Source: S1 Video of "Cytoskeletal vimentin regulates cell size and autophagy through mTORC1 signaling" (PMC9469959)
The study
The authors compare normal (wild-type, WT) mice and cells with mice and cells lacking vimentin (Vim −/−), a cytoskeletal intermediate filament protein. They ask whether vimentin has any role in cell size, and examine nutrient and growth-factor signalling and autophagy in mouse embryonic fibroblasts (MEFs).

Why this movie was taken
It is part of the basic description of the cultured cells. Live MEFs are filmed side by side in two panels, labelled in the frames: left, "MEF WT"; right, "MEF Vim -/-". The caption describes the cells as grown to confluency (covering the dish). The images are greyscale and look like phase contrast, with no fluorescent marker or colour code; the paper's other phase-contrast images of MEFs were taken with a 10× objective on a Cell-IQ system, but the settings for this movie are not stated. Whether these are the immortalised or the primary MEFs is also not stated. There is no printed clock or scale bar, and the frame interval and total duration are not given.

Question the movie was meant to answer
How do the cells in the two panels compare in size, and does that comparison change during the movie?

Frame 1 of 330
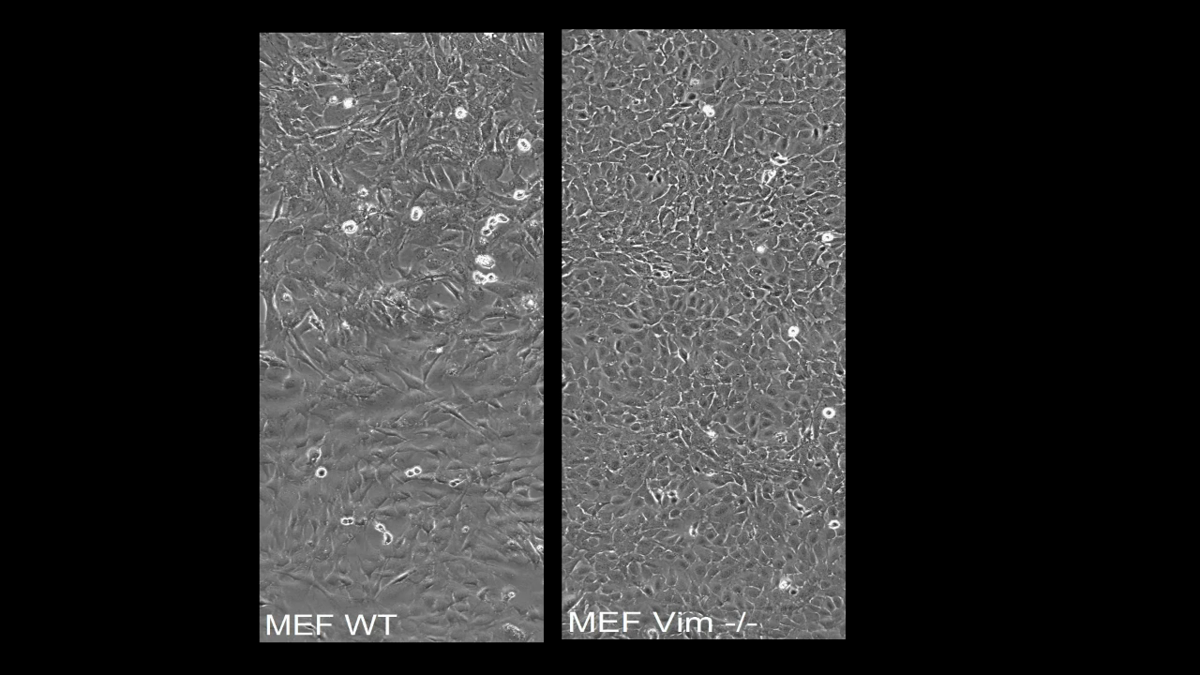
Mouse embryonic fibroblasts, connective-tissue cells that spread on the dish by pulling with actin and gripping through adhesions, form a confluent sheet in each panel. In normal fibroblasts, vimentin filaments run from around the nucleus toward the periphery, giving mechanical resilience and helping position organelles; the Vim −/− cells lack that network. A cell's size reflects the balance between growth, driven by nutrient and growth-factor signalling such as the mTORC1 pathway, and division. The experiment asks whether vimentin feeds into that balance.

The two populations already differ. WT cells are broad, thin and often spindle-shaped, overlapping so that many borders are hard to trace. Vim −/− cells pack as small polygons with distinct phase-bright edges, an almost epithelial-looking cobblestone, with many more cells in a similar area. If the magnifications match, each knockout cell covers less of the dish. That is footprint, not volume: denser packing or weaker spreading could shrink it without reducing cell mass.

Rounded, refractile cells sit on both sheets. Several in the WT occur as touching pairs, probably daughters of recent divisions, while irregular, granular ones may be dying; a single frame cannot separate these. Both cultures therefore begin crowded, and possibly still proliferating.

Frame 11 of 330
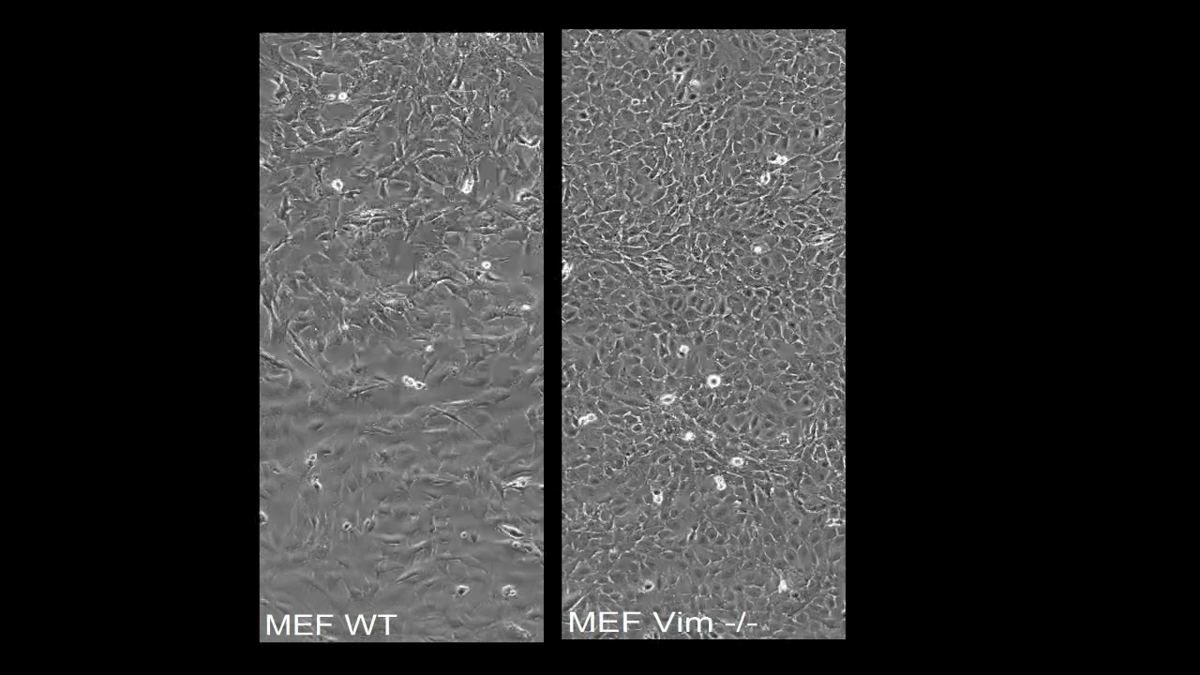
Both populations are proliferating despite being confluent, so contact with neighbours has not fully stopped the cell cycle. In the Vim −/− sheet, a cell near the top rounds up, becomes a touching pair and then flattens back into the layer. Another rounded cell at mid-height also becomes a pair, which then disappears into the sheet. In the WT, a rounded cell near the middle likewise becomes a pair, supporting the earlier reading of such doublets as daughters.

In mitosis, cells generally loosen their adhesions while cortical actomyosin tension and osmotic pressure round them up; the daughters then re-adhere. These knockout cells complete that cycle without vimentin. Most of the WT's initial bright cluster also disappears, through respreading or detachment.

Respread knockout cells rejoin the same small-celled mosaic, and WT cells remain broader, so the footprint difference persists. The WT's smoother patches are partly compression, not evidence of further spreading. These few divisions cannot establish relative proliferation rates.

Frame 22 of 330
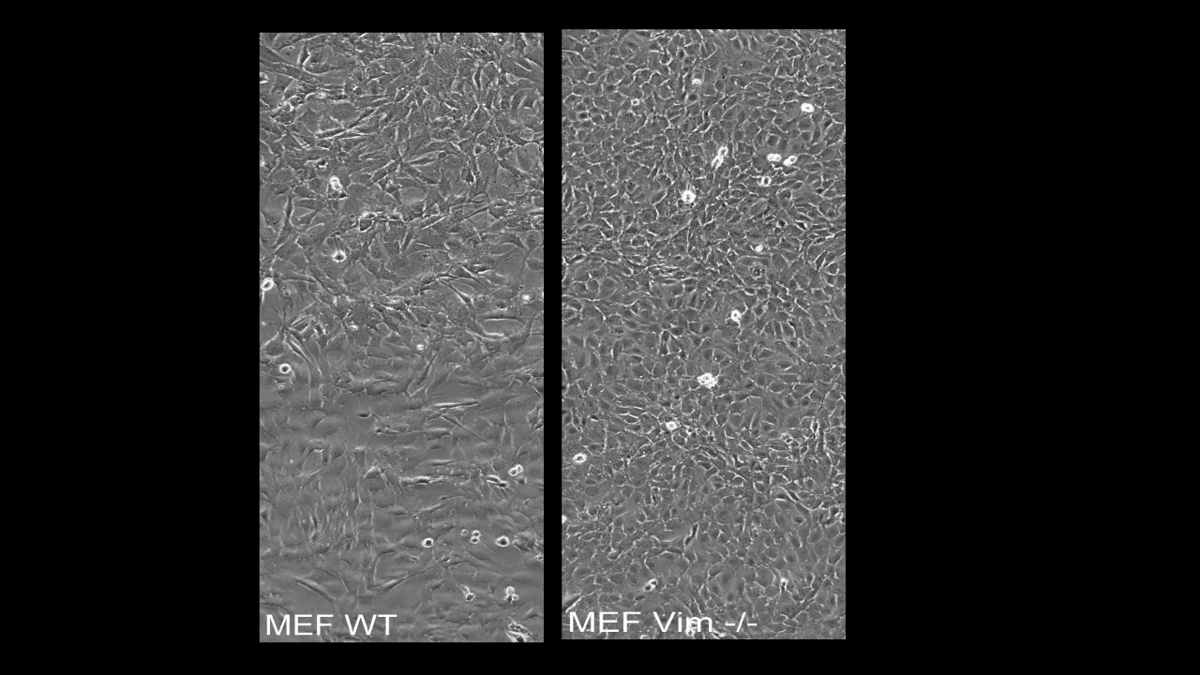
Mitotic cells in both confluent sheets keep passing through the rounding and respreading cycle. In the Vim −/− sheet, two rounded cells below mid-height become touching pairs and then flatten back into the layer, while fresh cells round up higher in the sheet and one of these has already become a pair. In the WT, a rounded cell in the upper left becomes a doublet, the earlier central pair respreads, and new round cells and doublets appear lower down.

One knockout cell behaves differently: it stays round while its neighbour divides and flattens, then becomes a lobed, bubbly cluster. That could be delayed, blebbing cytokinesis or apoptosis, perhaps after a stalled mitosis; whether its parts respread will help decide. One such cell says nothing general about losing vimentin.

The surrounding knockout cells still occupy much smaller polygons than the broad, overlapping WT cells. Division has not visibly altered that contrast, and only the footprint is being compared.

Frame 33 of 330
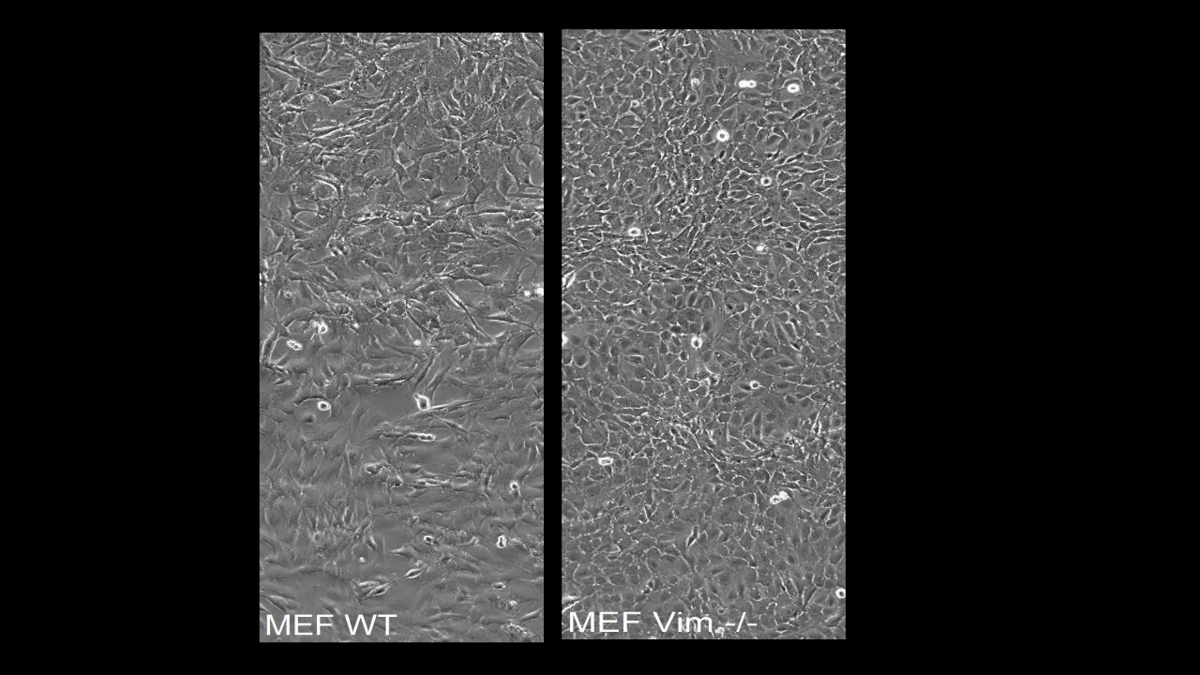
Most dividing Vim −/− cells complete rounding, cleavage and re-adhesion quickly. One knockout cell, rounded near the lobed cluster partway through the interval, becomes a pair and is already largely flattened by its end. The large rounded cell higher in the sheet likewise splits and merges back into the mosaic, and another near the top has just become a doublet.

The lobed cluster first resolves into a few distinct rounded bodies, then gives way to flattened cells with bright margins. That respreading favours a delayed or blebbing division over apoptosis. More than two lobes hint at multipolar cleavage, but phase contrast cannot confirm it. By contrast, one rounded knockout cell in the upper sheet stays round throughout, so it may be arrested in mitosis or dying.

WT fibroblasts also divide and respread, including the pair left of centre, while others round up nearby. Each daughter adopts its own population's form, probably because spreading and crowding at re-adhesion set its footprint, so knockout cells still cover less area.

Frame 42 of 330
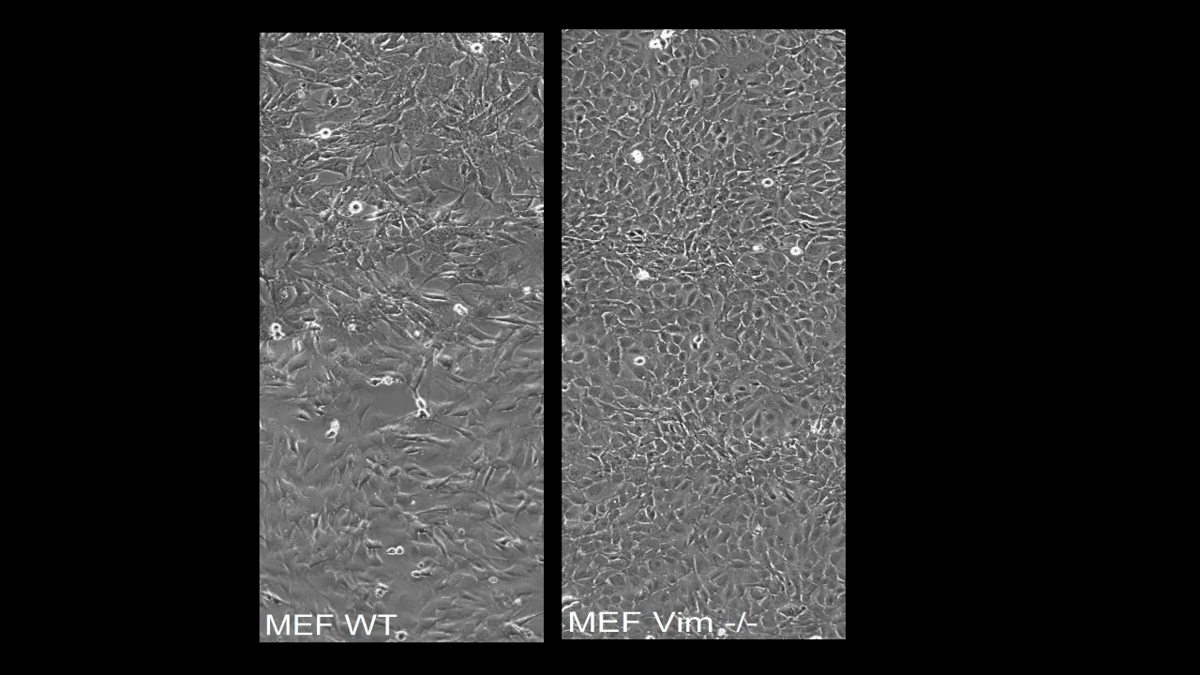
Both sheets keep dividing, and several cells can now be followed through cleavage. In the WT, the tethered central cell stays rounded at first, then becomes a touching pair while keeping a process attached to its neighbours. A rounded cell to its left also cleaves, and its daughters flatten. Among the Vim −/− cells, one left of centre rounds, pairs and spreads again, while the large round cell in the upper sheet, which had only just rounded, also splits and respreads. The cell suspected of arrest is a different, smaller one just below it. It stays compact through every image without cleaving, so it remains a candidate for arrest or death.

Rounding removes much of the effect of spreading, so mitotic cells hint at volume better than flattened footprints do. By eye, rounded WT and knockout cells differ less than their spread neighbours, suggesting that spreading or packing contributes to the persistent footprint gap. Few cells, bright halos and unconfirmed matching magnification make this tentative.

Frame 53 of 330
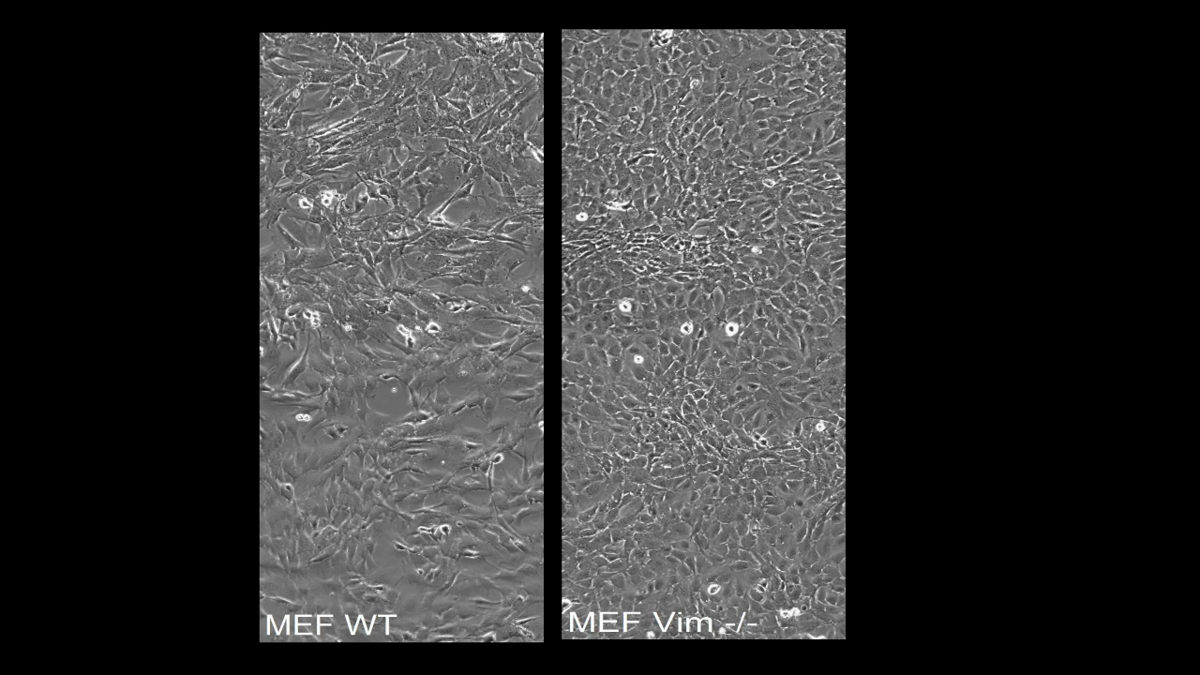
WT fibroblasts are dividing and also rearranging their sheet. The tethered central pair respreads along its attached processes. On the left, a cell rounds up and cleaves within the interval while a neighbouring doublet flattens. Higher up, a rounded cell elongates and becomes a pair. Between divisions, WT cells elongate and slide into new alignments, notably in the upper sheet, whereas most Vim −/− polygons keep their neighbours. Vimentin-null mouse fibroblasts polarise and migrate less well in other work [PMC11285968], but tight packing could equally hold these cells in place.

The knockout sheet is not uniform, though. Across its left half, above mid-height, cells now lie as slender, parallel bodies stacked into a crowded band, probably squeezed together as daughters are added. Elsewhere Vim −/− cells continue through mitosis: the large pair at the top and a cell near the right side separate and flatten, several cells newly round at mid-height, and one near the bottom becomes a doublet. The compact upper cell suspected of arrest loses brightness and settles as a small oval without visibly cleaving, so prolonged mitosis now looks unlikely. Another small cell, left of centre, stays round throughout.

Newly rounded knockout cells still approach WT mitotic cells in apparent size, while spread footprints remain clearly smaller.

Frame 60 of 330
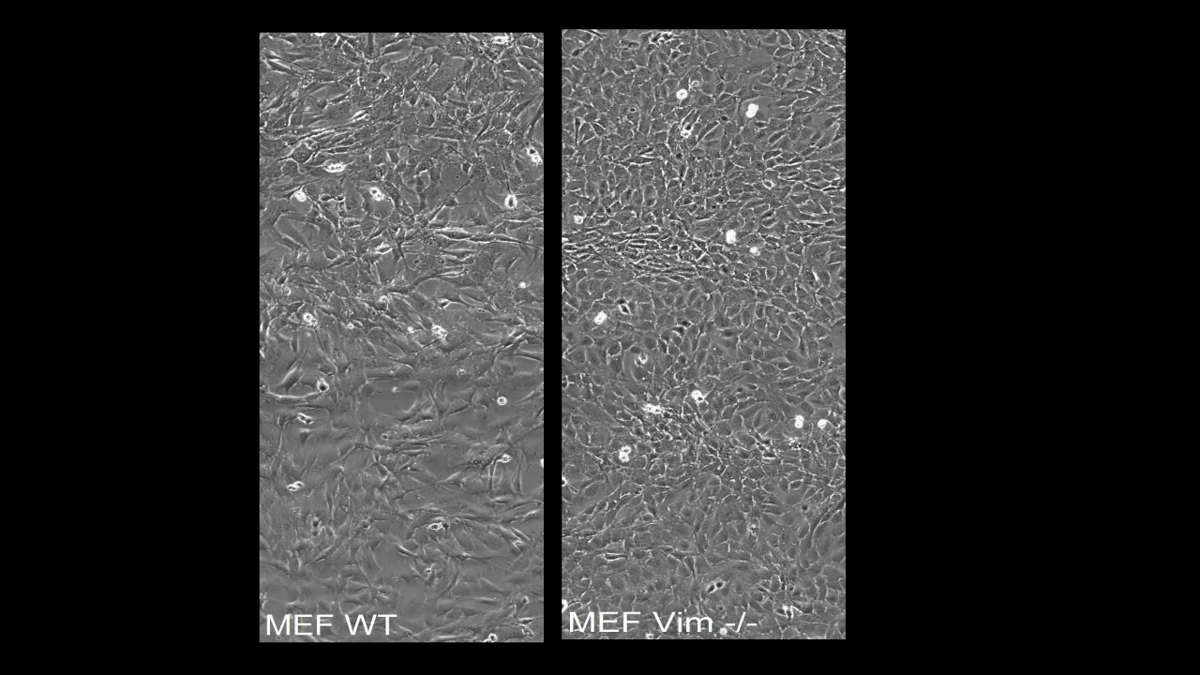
Vim −/− cells are completing mitosis in quick succession. Of four cells rounded at mid-height, two near the centre cleave and are already flattening as dark, bright-edged cells. The uppermost also respreads, while a neighbour that rounds during the interval becomes a pair. The small round cell left of centre elongates into a pair and then flattens, so the earlier suspicion of death there was probably wrong: it was simply in mitosis. Others cleave higher and lower in the sheet. One round cell near the right side has not divided and is now the candidate for delay.

WT fibroblasts do the same: a cell in the upper left and another lower down each round and become a pair. One long spindle also retracts into a compact, partly rounded body, perhaps entering mitosis.

Each division adds cells to an already full sheet, so crowding itself may help keep knockout footprints small. The WT–knockout gap has not visibly changed.

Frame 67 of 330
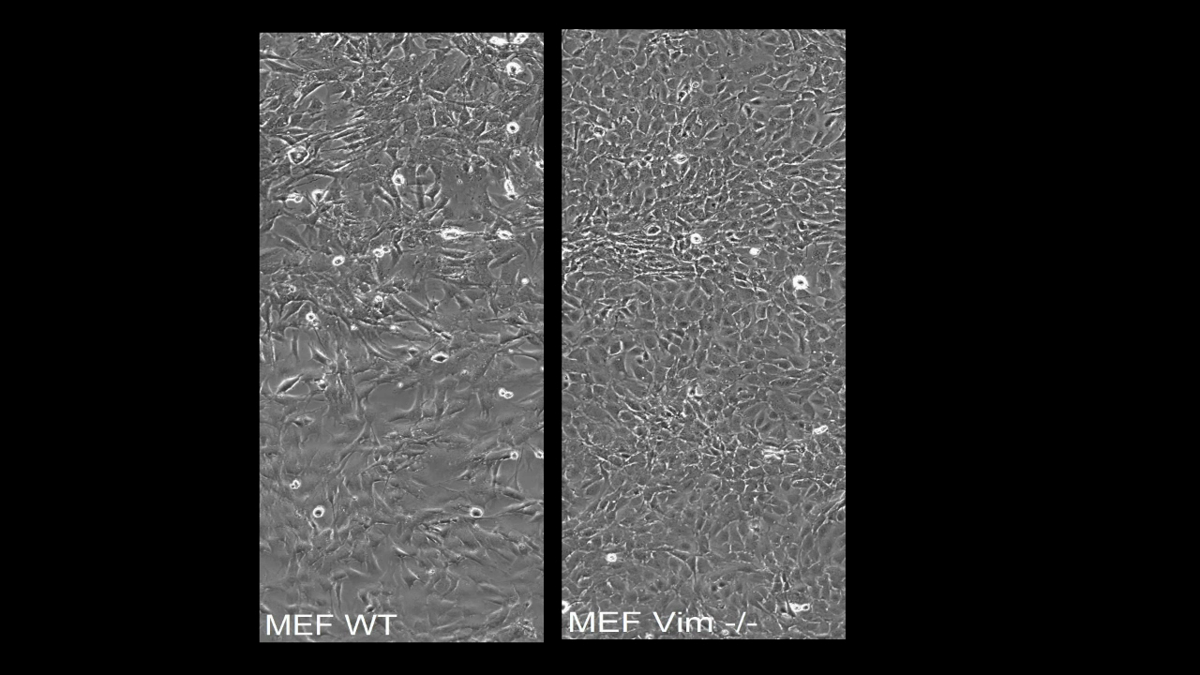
Mitosis continues in both sheets, and the cells showing it have turned over. Most Vim −/− cells that were round or paired have flattened back into the polygons. The suspected delayed cell near the right side elongates and probably cleaves, so arrest now looks unlikely. A cell beside it rounds and is already stretching flat. A small bright body at upper mid-height persists, so it may be dead or stalled.

In the WT, the retracting spindle rounds up fully and then stretches into a larger and a smaller body, probably separating daughters. Just below it, two other spindles lie end to end. The left one rounds first while keeping long processes at both ends, and the right one rounds an image later, so these are neighbours entering mitosis one after the other. Two other round WT cells become pairs, and several more have just rounded.

The picture advances only once every three to four frames, so mitotic stages can fall between images; my earlier remarks on speed were too confident. The shift toward more round WT cells may be chance timing. WT cells still spread wider, with no visible change in the footprint gap.

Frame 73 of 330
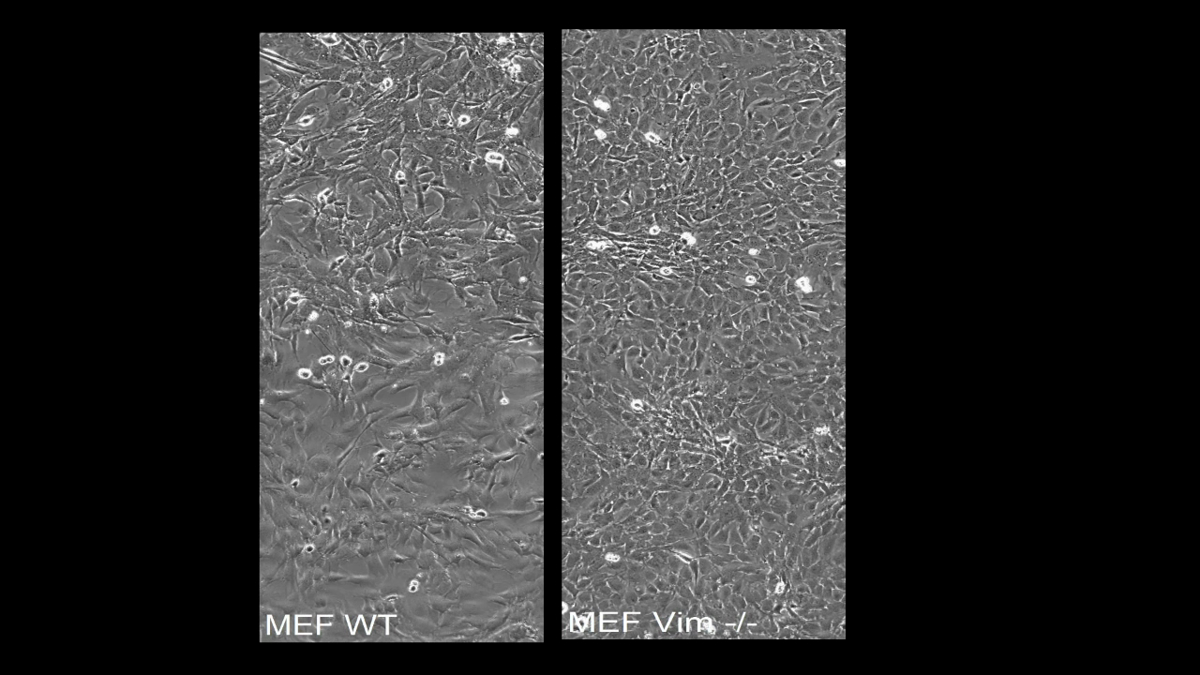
Mitosis dominates this interval in both sheets. In the WT, a lens-shaped cell near the middle rounds fully and then cleaves into a pair. Some rounded WT cells show a dark bar across the body, probably chromosomes aligned at metaphase. One of these, in the upper left, then elongates and appears to separate. Four bright bodies now crowd the left of the WT sheet at mid-height, and at least one has become a pair. Such clustering could reflect related cells cycling together, or chance.

Along the WT spindle line, the left cell flattens while the right one becomes its own doublet, so the two neighbours do go through mitosis separately. The higher cell that had stretched in two is already flat and slender.

In the Vim −/− sheet, the large cell near the right edge stays round, then elongates into a probable pair. Several others round or cleave, so the WT's apparent excess of mitoses was probably timing. The small bright body at upper mid-height remains unchanged, making death more likely. Spread knockout cells still cover less area.

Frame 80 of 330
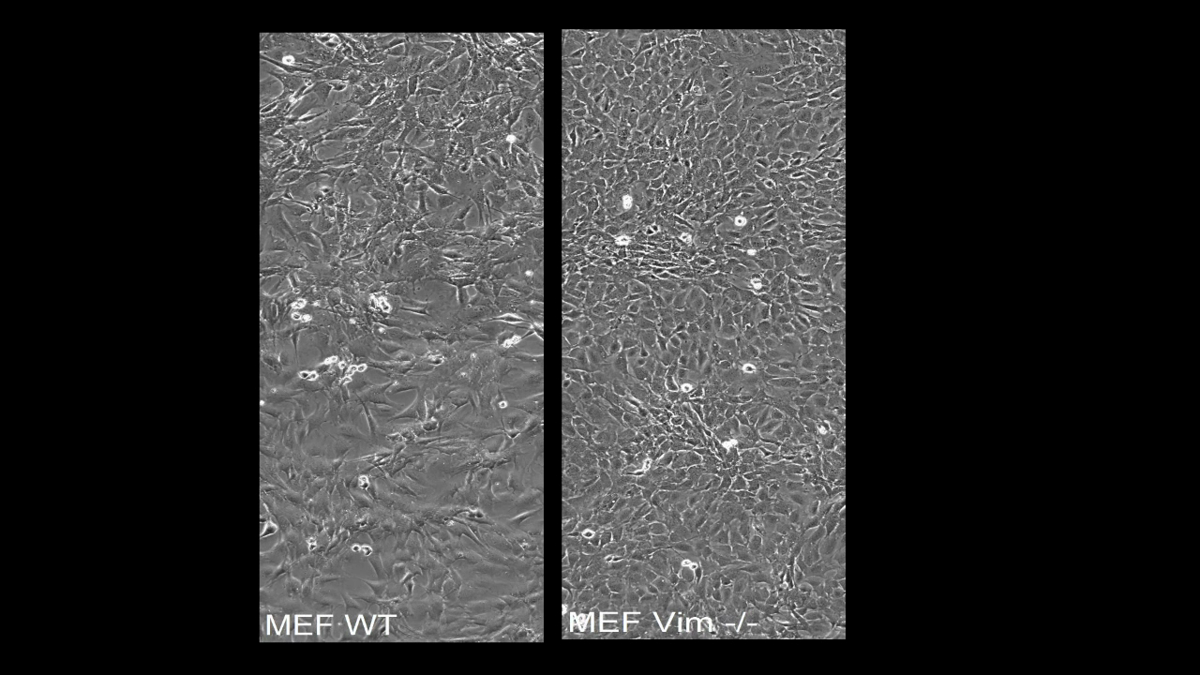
The clustered WT cells finish mitosis almost together. The bright bodies on the left at mid-height resolve into a row of doublets, and two cells just above them cleave as well, so that group was mostly mitotic cells and not debris. Related cells with similar cycle timing could explain this, though chance remains possible. Elsewhere, WT cells that were lens-shaped or round near the right edge and toward the bottom become pairs, while the large barred cell and central doublet respread. A granular WT cell left of centre becomes a bright lobed cluster; abnormal division, blebbing death or overlapping rounded cells could all produce that.

Vim −/− cells turn over similarly. The three bright cells or pairs high in the sheet flatten into the mosaic, while three cells that round lower down cleave. The small persistent body remains unchanged, consistent with death.

Freshly divided daughters look similarly compact in both genotypes, but spread WT cells still cover more area.

